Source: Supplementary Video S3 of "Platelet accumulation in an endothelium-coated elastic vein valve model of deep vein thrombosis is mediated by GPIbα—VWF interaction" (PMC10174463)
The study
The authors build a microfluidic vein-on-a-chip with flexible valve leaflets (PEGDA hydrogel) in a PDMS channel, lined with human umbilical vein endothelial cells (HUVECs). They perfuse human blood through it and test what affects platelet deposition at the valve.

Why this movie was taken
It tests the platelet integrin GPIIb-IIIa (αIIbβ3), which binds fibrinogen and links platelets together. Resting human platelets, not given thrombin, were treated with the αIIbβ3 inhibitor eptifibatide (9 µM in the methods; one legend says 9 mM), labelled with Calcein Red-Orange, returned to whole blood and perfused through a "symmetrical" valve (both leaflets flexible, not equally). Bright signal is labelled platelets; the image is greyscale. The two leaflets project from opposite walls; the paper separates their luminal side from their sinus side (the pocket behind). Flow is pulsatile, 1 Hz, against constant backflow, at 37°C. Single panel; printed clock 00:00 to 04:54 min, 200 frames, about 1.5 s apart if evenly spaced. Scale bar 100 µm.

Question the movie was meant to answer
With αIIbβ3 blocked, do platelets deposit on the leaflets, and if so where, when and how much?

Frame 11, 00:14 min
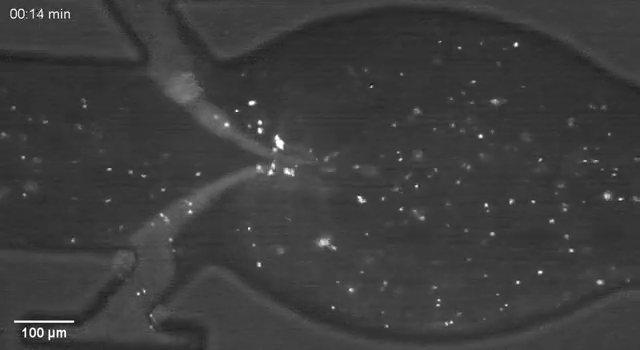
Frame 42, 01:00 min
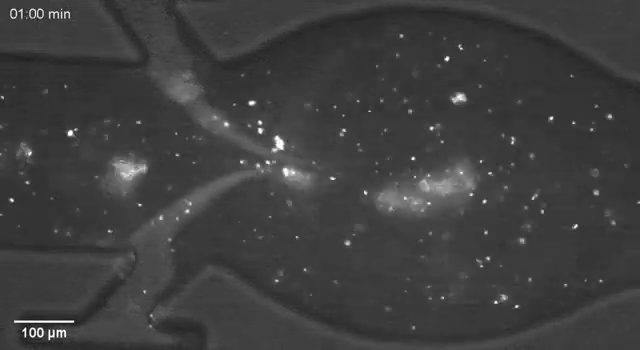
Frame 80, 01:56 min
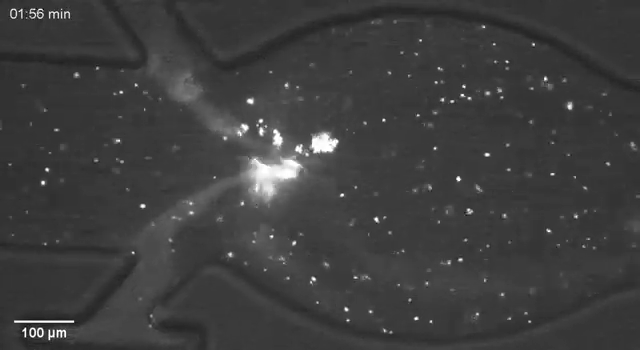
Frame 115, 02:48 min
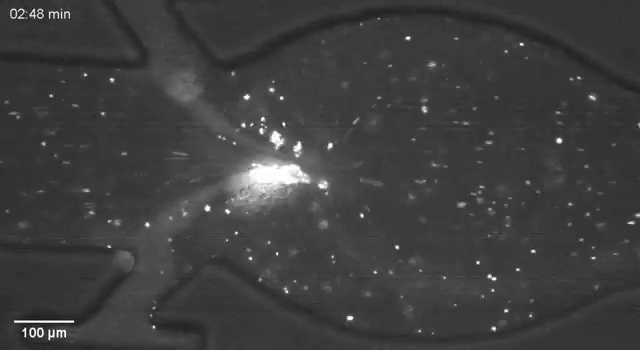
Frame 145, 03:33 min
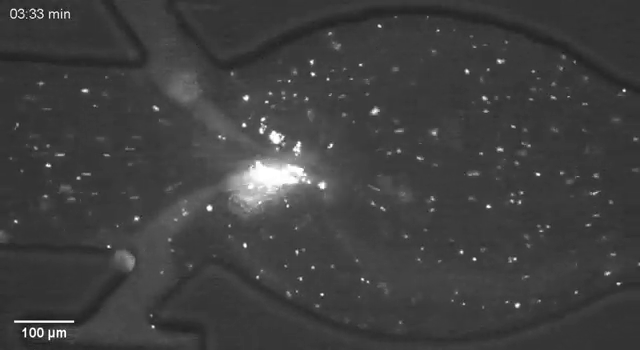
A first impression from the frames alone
The upper tip aggregate creeps away from the midline and its swing grows before it is lost. Seen: in the kymograph the trace does not repeat exactly. Over the last three cycles or so both the open and closed positions shift away from the midline. The final swing is the largest, with a spread, dimmer trace. The aggregate also changes from a compact ball (frame 57) to an irregular body with downstream satellites (frame 103) and then a smeared, paler body (frame 109); it is absent after the cut. Inference: its attachment or internal bonds were yielding over successive beats (fatigue), rather than failing suddenly. The notes call it stable by area, and area would miss this. The loss itself was not recorded, and drift of the leaflet or focus could contribute.

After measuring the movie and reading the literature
One platelet clump slips as the valve beats
One clump of platelets beyond the tip of an artificial vein-valve leaflet moved about 7-8 micrometres out of place over five beats while its neighbours returned to nearly the same spots, and it was gone in the next recorded stretch; the loss itself was not filmed, so a link between the two is untested.

What could not be tested comes first. The loss of the aggregate falls in an unrecorded gap, so whether slipping led to detachment is unknown; and of five tip bodies or stretches tracked, only this one crept.

Platelets collect at the leaflet tips and are rocked by every beat. The compact aggregate beyond the upper tip does more than ride that rocking. Comparing the same phase of successive beats, it moved away from the midline by about 5 px (8 µm) when open and 4.3 px (7 µm) when closed, over five intervals. Clusters further back on the same leaflet moved about half a pixel or less, and the channel wall did not move. Steps were uneven: about 0.6, 1.3, 0.35, 0.9 and 1.9 px open, with a similar sequence closed. The smallest are within the scatter of control clusters; the three larger ones are not matched by the neighbour in this stretch. Steps seem to be gained around opening, but part of the last one was recovered on closure, so a ratchet is only suggested.

The first reading needs correcting. Movement is already clear by the second interval, not only in the last three cycles. The swing is nearly constant and clearly larger only in the final beat. The pale smear is local: the aggregate's edges soften while neighbours stay sharp, which suggests tilting out of focus, with some change of material since brightness falls and partly returns. The satellites are transient.

Time also needs correcting. The beat takes 10 frames here and in four of four other movies, whose printed intervals differ about eightfold. With 1 Hz pumping, frames are about 0.1 s apart; free platelets persisting between frames agree. The stretch therefore covers six real beats, far too few to speak of fatigue.

The tip ball in Video 2 (no eptifibatide) holds its place within bursts, so creep is not an inevitable product of chip or method. It is a different valve and a single comparison, and says nothing about an effect of eptifibatide. In Video 4 (thrombin) a large cap breaks at the end, so loss is not unique to blocked integrin.

The paper, including Figure 2 and S1 for this experiment, measures area only. The same group had reported tip aggregates detaching at a critical size. What remains new is the displacement of one aggregate in the stretch before it was lost: real, small, and worth continuous recording.

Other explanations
1. Stage, leaflet or beat-phase drift: wall and neighbour clusters nearly static at matched phase. Phase mismatch may explain the 0.3-0.5 px steps but not the 4-5 px total. About 0.04.

2. Defocus or motion blur alone: both edges move about 4 px, neighbours stay sharp, open-plateau motion is about 1 px per frame or less. Both edges do soften, so tilt in z is probably part of it and explains the 'smeared, paler' look better than fragmentation. Blur alone about 0.06.

3. Remodelling, with platelets lost on the lumen side and gained on the sinus side: brightness falls 83k to 72k then rises to 77k and the outline changes. Against: texture moves as a body. Main cause about 0.12; likely contributor.

4. Local bending of the thin tip beyond cluster A, from drag on the aggregate: A shifts -0.4 to -0.5 px, about a tenth; the tip itself could not be tracked. About 0.1.

5. Harmless settling unrelated to the later loss: compatible with the displacement; cannot be separated from pre-detachment yielding because the loss falls in an unrecorded gap.

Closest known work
Nearest: PMC7497694 (opened at passages), same group's earlier valve chip: platelet aggregates at stiff leaflet tips under pulsed flow attach weakly, detach at a critical size (one at 93 s) and re-form. Same: tip site, pulsatile flow, loss. Differs: area over time, no eptifibatide, no displacement before loss in the passages read. Its 100 ms image interval (particle experiments) fits the 10-frame beat. Left as new: only the matched-phase displacement of 1 aggregate in the stretch before it was lost.

PMC12520524 (opened at passages): creep-driven fatigue of fibrin under cyclic loading. Same: the concept. Differs: fibrin gel, 30,000 cycles.

PMC3880267 (opened at passages): aspirin made high-shear thrombi about 4 times more prone to detach; eptifibatide reduced occlusion. Differs: stenosis, occlusion readout.

Not opened, search openings only: PMC7224566, PMC10275038 (models of thrombus deformation, embolus release, bond rupture), PMC3682094 (GPIIb-IIIa antagonists destabilise platelet aggregates).

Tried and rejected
Stage or leaflet drift: rejected by wall and neighbour tracking. General motion blur or focus loss: rejected by neighbour sharpness. Steadily growing swing: not supported, only the last beat. Creep limited to the last three cycles: not supported, the second interval already gives about 1.3 px. 'Satellites' as fragments: transient, could be passing platelets. A strict opening-stroke ratchet: weakened by partial recovery at the last closure. Tracking the leaflet tip under the aggregate: failed, glare. Template tracks of cluster A that jumped to a wrong object (-10 px) were discarded, as was the lag-9 closed step of a check.

